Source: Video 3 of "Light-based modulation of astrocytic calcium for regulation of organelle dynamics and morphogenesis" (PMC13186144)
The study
The authors expose cultured astrocytes (primary, from newborn rat cortex) to short mercury lamp illumination, film calcium, and study how calcium relates to organelle movement and process growth.

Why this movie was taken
It is part of the work on where calcium signals come from. Astrocytes express the calcium sensor GCaMP6f (green, brighter when calcium rises). 2-APB (100 µM, 2 h) inhibits IP3 receptors, calcium channels of the endoplasmic reticulum; DMSO is the vehicle control. Part I, after a title card, is the resting state; Part II is with the lamp protocol (the paper's milder one: 4 s, 7.3–9 mW, excitation 450/50 nm). In the frames, DMSO is the top row and 2-APB the bottom row (the caption says left and right). Each row has panels marked "-" and "+", probably before and after the treatment, but this is not explained. Airyscan Fast imaging, one frame every 0.5 s, played at 20 frames/s; a clock in seconds is printed. Scale bar 5 µm.

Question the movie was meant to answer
What does the calcium signal do, at rest and with lamp illumination, in cells given DMSO or 2-APB?

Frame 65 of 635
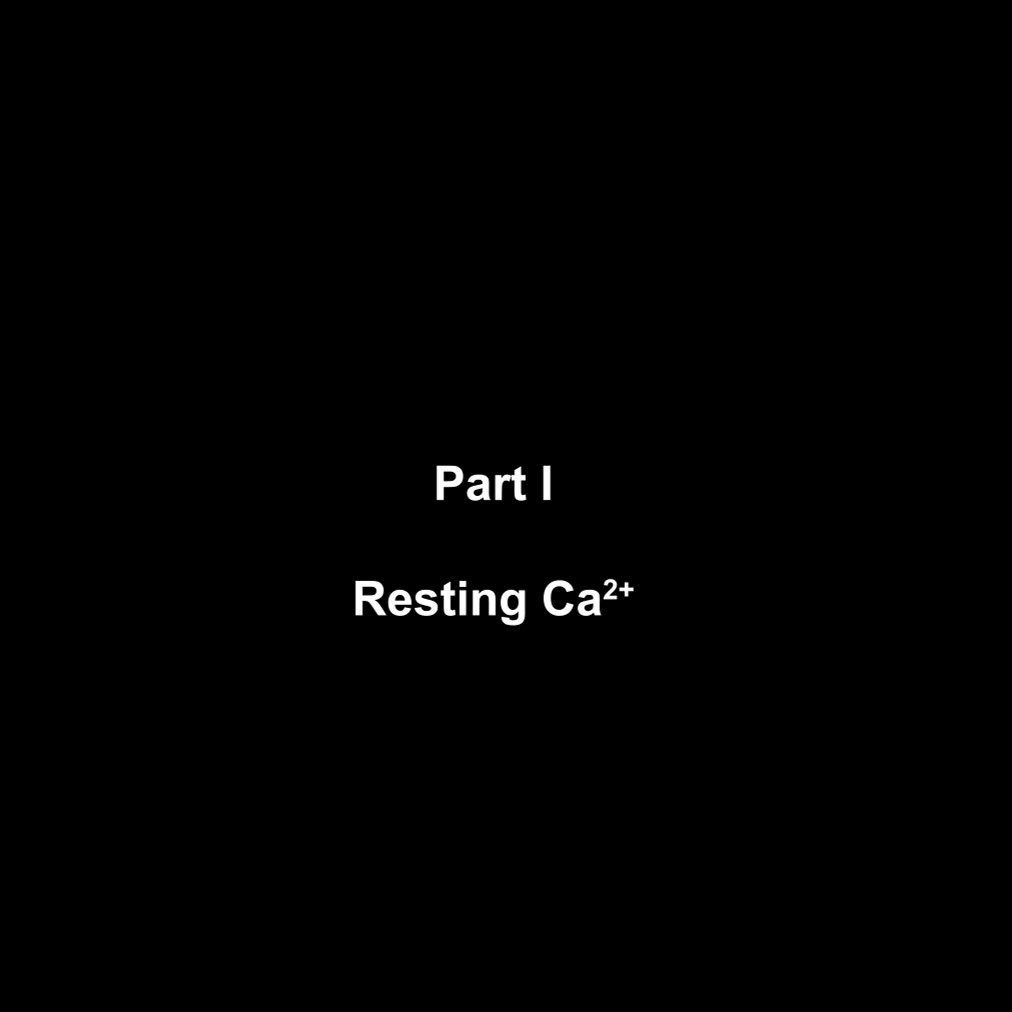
Cultured astrocytes keep cytosolic calcium low, around 100 nM in most cells, by pumping it into the endoplasmic reticulum through SERCA and out across the plasma membrane. From other work, the main route for release is the IP3 receptor: Gq-coupled receptors activate phospholipase C, IP3 opens the channel, and released calcium promotes further opening of neighbouring receptors, so a local puff can grow into a wave across the cell. Even unstimulated astrocytes often show such transients, and store-operated and other membrane channels add calcium from outside. GCaMP6f in these cells brightens as calcium binds its calmodulin domain, fast enough to follow events lasting a second or so.

The experiment asks how much of the resting signal, and of any signal seen with the lamp, depends on IP3 receptors. If they are the source, 2-APB should quiet the cells while DMSO should not. 2-APB also affects store-operated entry, TRP channels and, at high doses, SERCA, so a loss of signal would not by itself prove that the IP3 receptor is the source.

No cell is visible yet: this is the title card for the resting-calcium part, so the cells' baseline activity remains to be seen, before any lamp illumination.

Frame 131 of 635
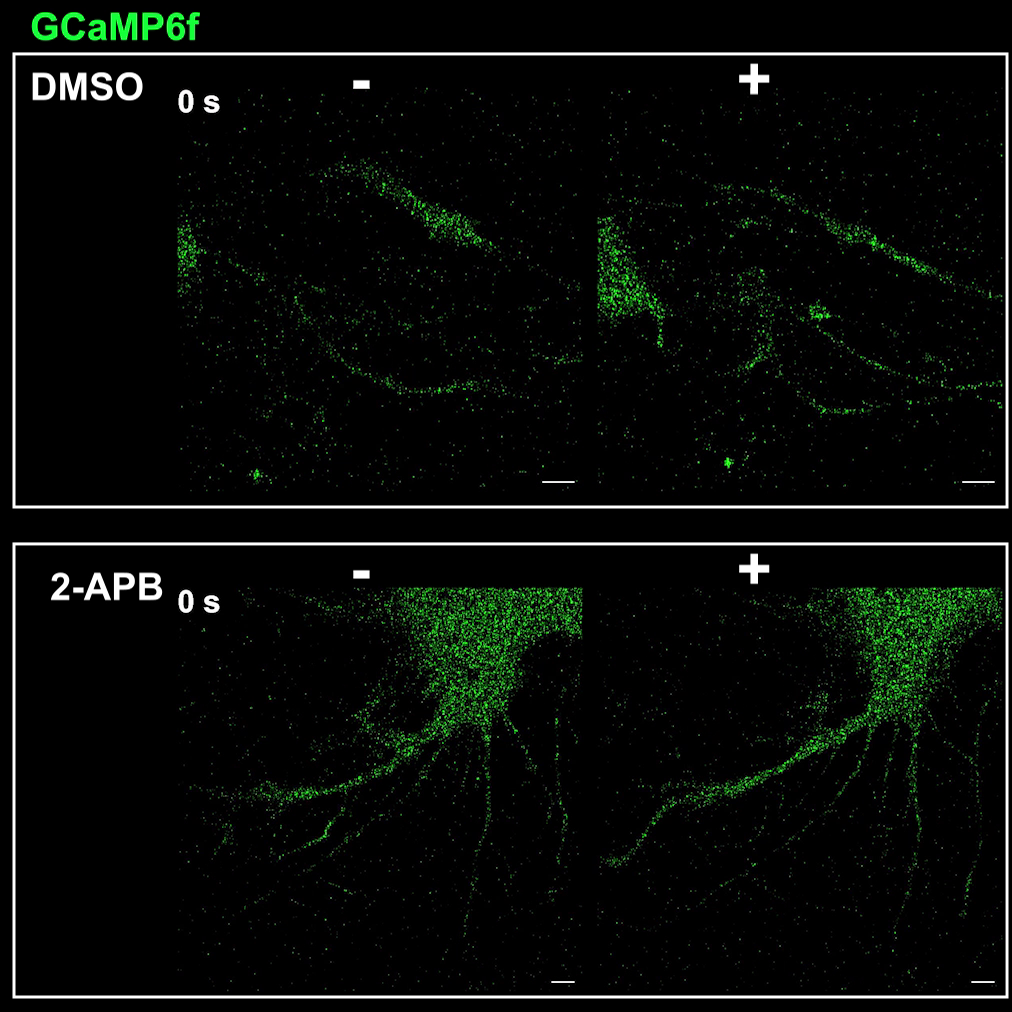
At the start of the resting recording, the astrocytes hold calcium low in their cell bodies and main processes, where GCaMP6f is dim and grainy in all four panels. One fine side branch of the 2-APB-field cell in "-" is an exception: roughly 14 µm of it stands out well above its neighbours, probably a local calcium transient caught in progress, although one time point cannot show its course. The 2-APB field contains a broad cell body giving off many fine processes, while the DMSO field shows mostly slender processes and the edge of a body. The stronger signal in the 2-APB cell, already there in "-", therefore probably reflects its thickness or sensor expression rather than higher calcium.

Each pair seems to show the same cells, and the paper's matching movie of global signals is captioned as before and after the 2 h treatment, so "+" is very probably after. The 2-APB-treated cell has then kept its branched form and body brightness, with its main process reaching farther and its body narrower. The elongated DMSO cell is also thinner, so remodelling cannot be assigned to IP3 receptor block.

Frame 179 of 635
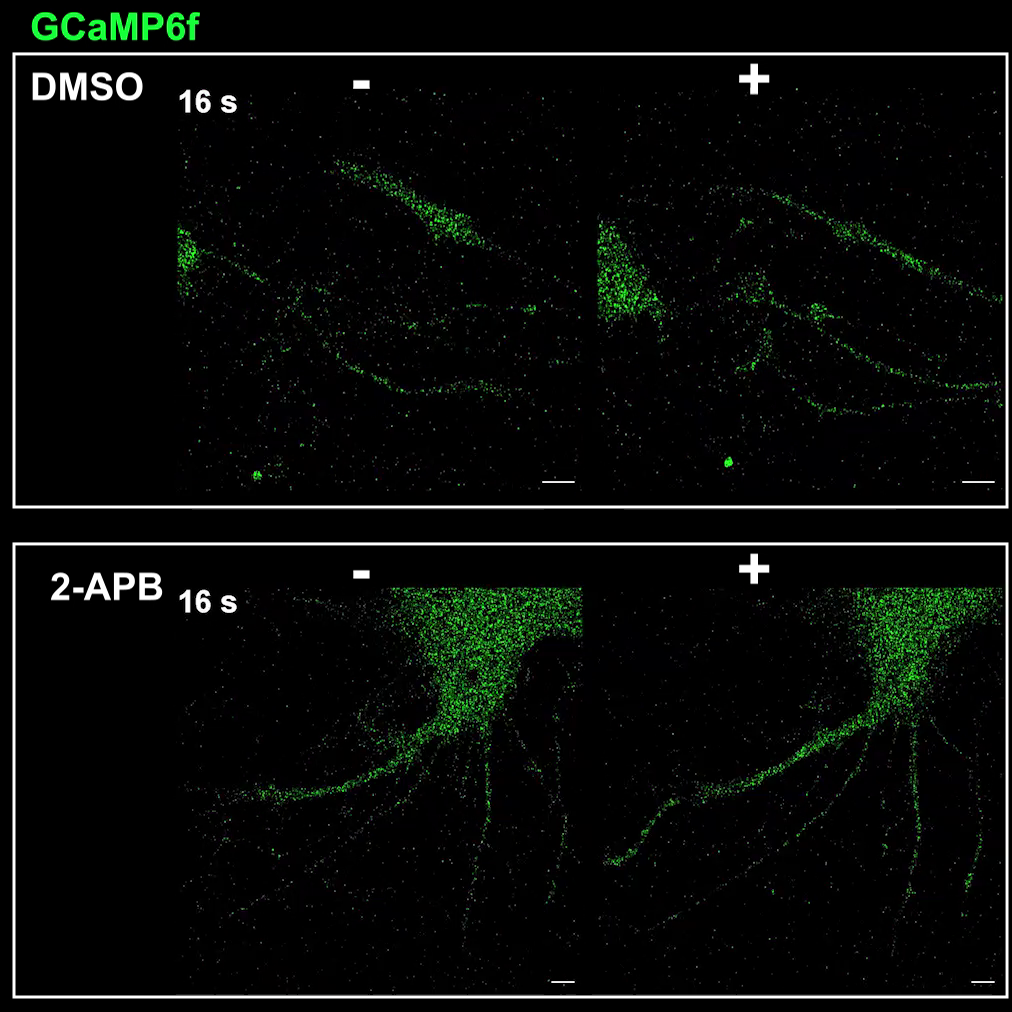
The astrocytes keep cytosolic calcium near its floor in their cell bodies for these 16 s, but their fine processes are not silent. The side branch in 2-APB "-" that was lit at 0 s fades within about 2 s. A thin looped process in DMSO "+" lights for about a second at 3 s. In DMSO "-", about 10 µm of a forked fine process brightens at 13 s and fades by 15-16 s.

The largest event is in DMSO "+": at 14 s about 30 µm of the middle process brightens three- to fourfold within one image and returns to baseline by about 17 s. So fast a rise along such a length suggests many sites recruited together, by release from the endoplasmic reticulum or by entry, before pumping clears the calcium. The neighbouring processes and the body do not join in, which argues against a change in imaging.

In 2-APB "+", a short arc of fine process beside the large body, at the field edge, lights at about 5 s and fades by 6-7 s. Spontaneous local transients therefore occur in all four panels, including after the drug, and rest is a state of sparse events rather than silence.

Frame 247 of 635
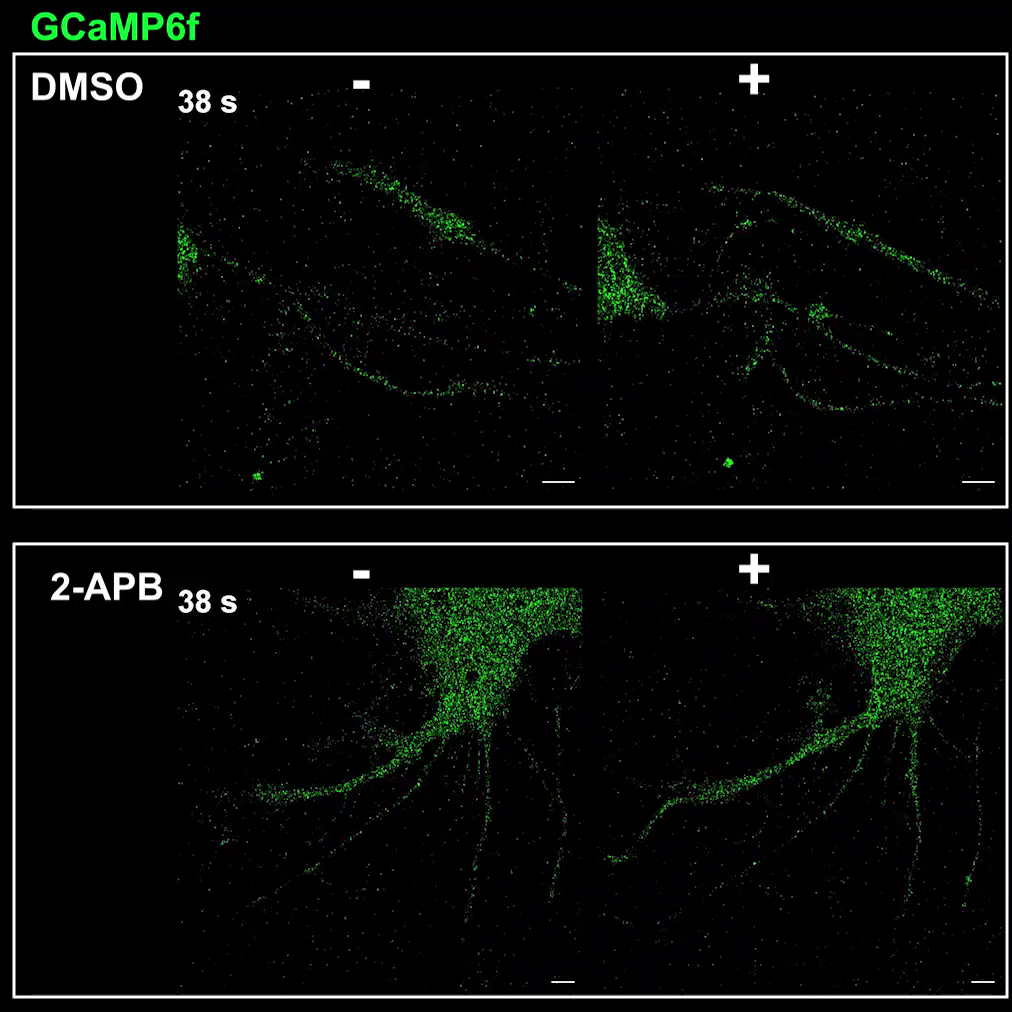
The astrocytes stay near resting calcium for another 22 s, with one site active. In 2-APB "+", the short arc of fine process beside the large cell body that lit at 5 s fires again: it is bright at 19-20 s, dims by 22 s, brightens a second time at 23-24 s and is essentially gone by 27 s. About 10 µm lights each time, and the neighbouring body and branches do not brighten with it. This is probably one source that opens repeatedly in a thin process, perhaps of another cell. A process drifting in and out of focus could look similar.

Since "+" is very probably after treatment, 2-APB has not abolished all local signalling. Astrocyte process transients elsewhere can be fed by membrane entry such as TRPA1 or by mitochondrial release [PMC8533159]. Here the source could be one of these, incompletely blocked IP3 receptors, or a channel that 2-APB itself opens. The DMSO cells show no comparable event in these seconds, but they fired earlier in the minute, so the difference says nothing about the drug.

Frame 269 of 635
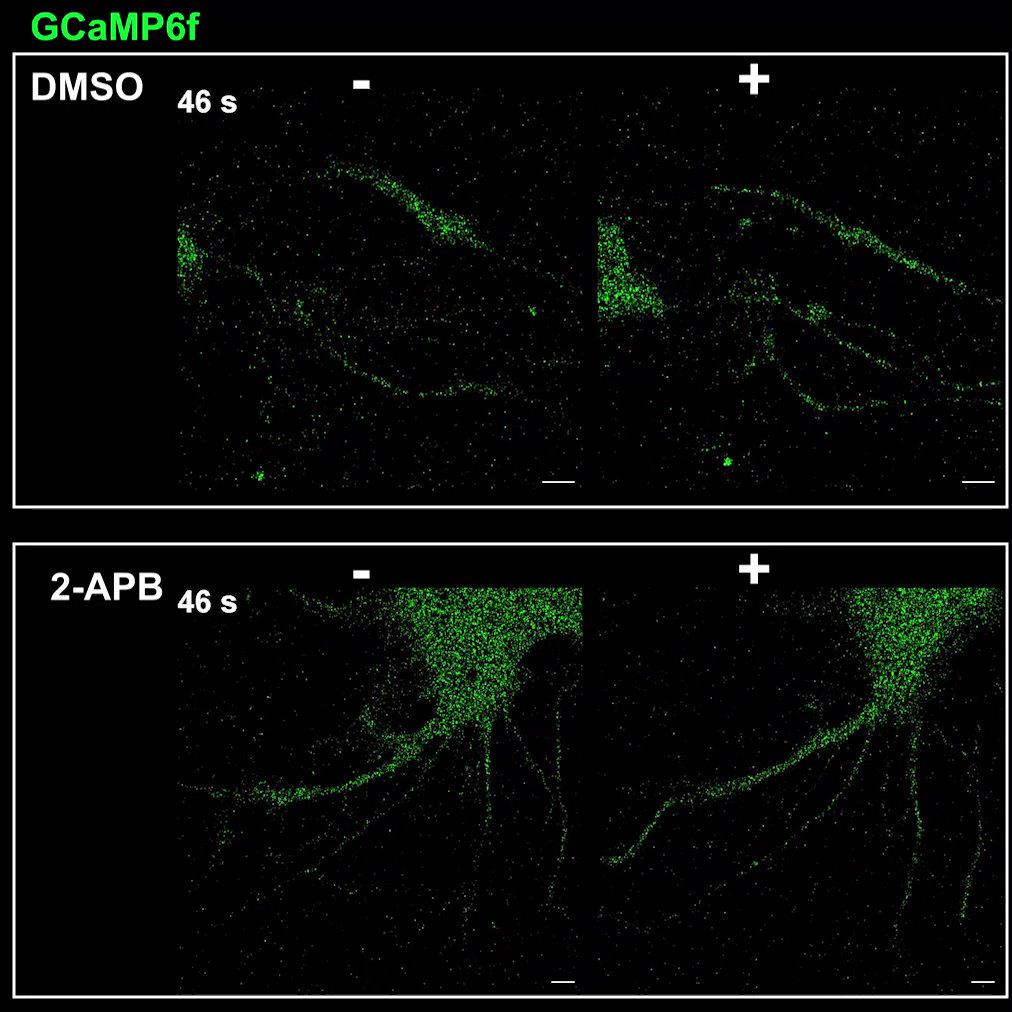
The astrocytes keep cell-body calcium at rest for another 8 s, and no wave enters the main processes. The recurrent site in 2-APB "+" stays dark.

Fine branches of the 2-APB-field cell in "-" now fire one after another. At 42 s roughly 10 µm of a slender process far from the body brightens three- to fourfold and is back near baseline within about a second. At 43 s a separate thin branch beneath it lights over about 8 µm, fades, and partly lights again near 45 s. Each is confined, and the body and thicker processes do not follow, as expected if a small channel cluster opens in a process with little cytosol to dilute the calcium while pumps and buffers stop the spread. Firing at neighbouring sites a second apart could mean a shared local trigger or chance.

The DMSO cells show no clear event in these seconds. Resting activity is sparse and spread over both conditions, so a stimulus that raises calcium in the control should give a stronger test of 2-APB.

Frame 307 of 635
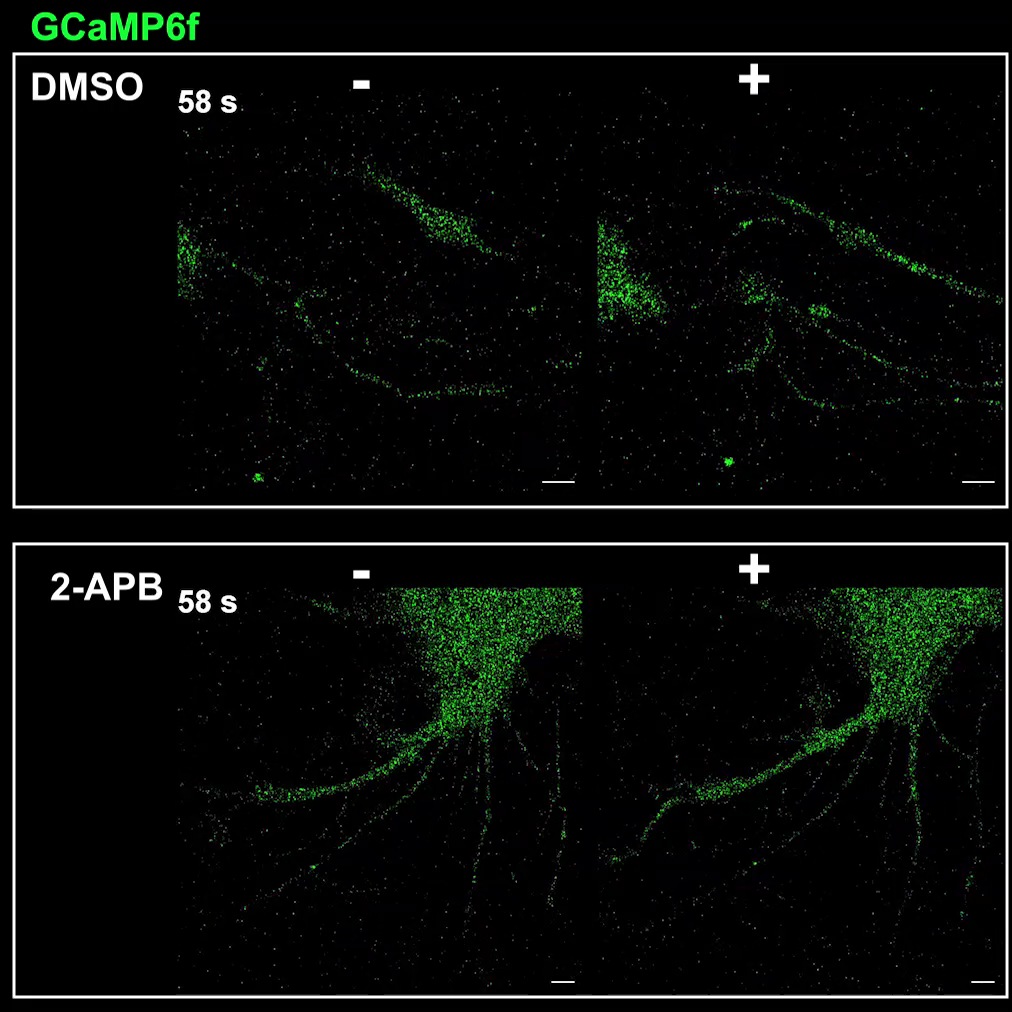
The astrocytes hold resting calcium in their bodies and main processes for another 12 s, while two fine processes fire locally. In 2-APB "-", the side branch that was lit at 0 s fires again at 47 s over about 14 µm and fades within a second or two. Its reuse suggests a fixed cluster of channels that recovers between openings. In DMSO "+", the last 7 µm or so of the lower process visible in the field lights at 57 s, about fourfold, and is nearly dark by 58 s.

No event appears in 2-APB "+". Its main process looks slightly fuller in two stretches by 58 s without GCaMP6f clearly becoming brighter, so a small shift of cytoplasm or of focus is more likely than a calcium transient. The compact spot below the DMSO processes persists throughout in both panels, unlike a calcium puff, and is probably aggregated sensor or autofluorescent material.

The steady body baseline also argues against a large calcium leak or progressive overload under 2-APB, although GCaMP6f cannot report how full the endoplasmic reticulum store is.

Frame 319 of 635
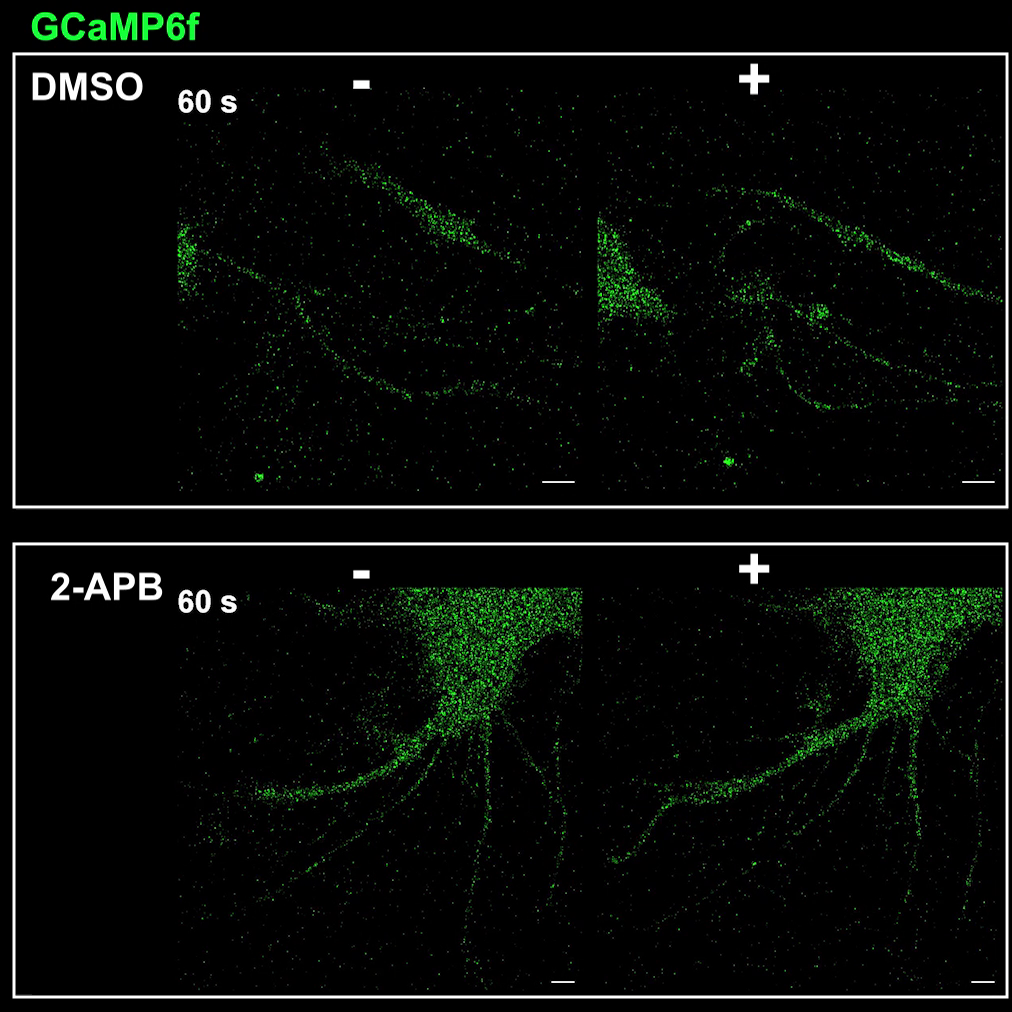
The astrocytes finish the resting recording with cytosolic calcium near its floor, with no rise in any cell body or main process. Only about 1-2 s of new activity is added here, since the clock stops at 60 s and the last image is held. One DMSO process in "-" looks more continuous at the end, but the cell-free background is also more speckled, so this does not indicate calcium entry or release. The fuller stretches of the 2-APB "+" process do not brighten either, which fits the earlier reading that they were not a transient.

The resting minute therefore gives sparse local transients in fine processes of every panel: a handful each in DMSO "+" and 2-APB "-", one clear one in DMSO "-", and repeated firing of one edge site in 2-APB "+". At this low rate IP3 receptor block cannot be shown to reduce resting activity, and the edge site shows that some of it survives the drug. The cell bodies provide a stable baseline in both conditions, and the fine processes a sparse one, against which a frequent response to the lamp should stand out.

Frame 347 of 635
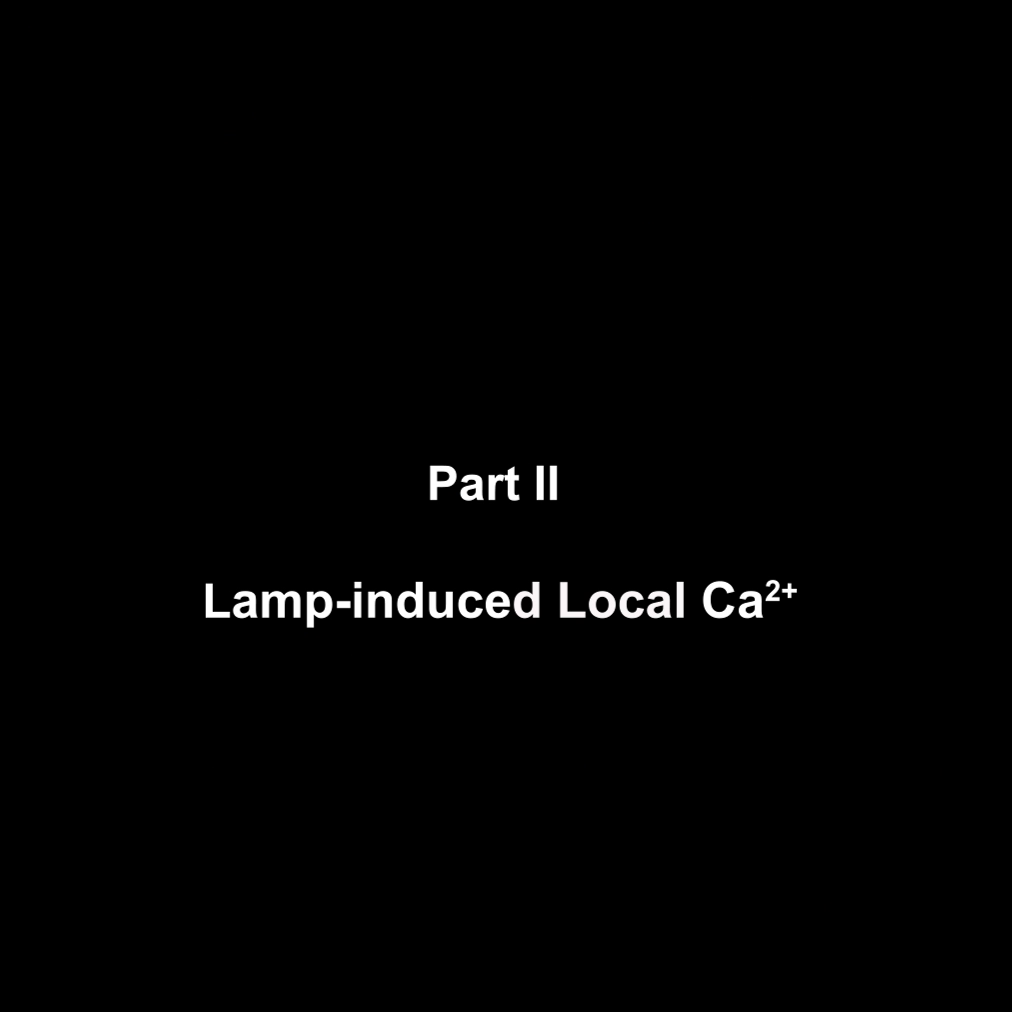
The astrocytes add no new activity here: the resting recording is held at 60 s until the card announcing lamp-induced local calcium, so the response itself is still to be seen.

Blue light in the lamp's 425–475 nm band is absorbed by flavins and, in other cells, generates reactive oxygen species. These can sensitise IP3 receptors, activate phospholipase C or open membrane channels such as TRPA1, so several routes could plausibly raise calcium in these astrocytes. "Local" is the authors' word. It would suggest release or entry confined to a patch of process by buffering and pumping, without the regenerative spread that makes a wave.

If IP3 receptors carry the response, DMSO "+" should show local rises that are weaker or absent in 2-APB "+", assuming "+" means after treatment. Rises that persist under 2-APB would point to entry, another store or incomplete block.

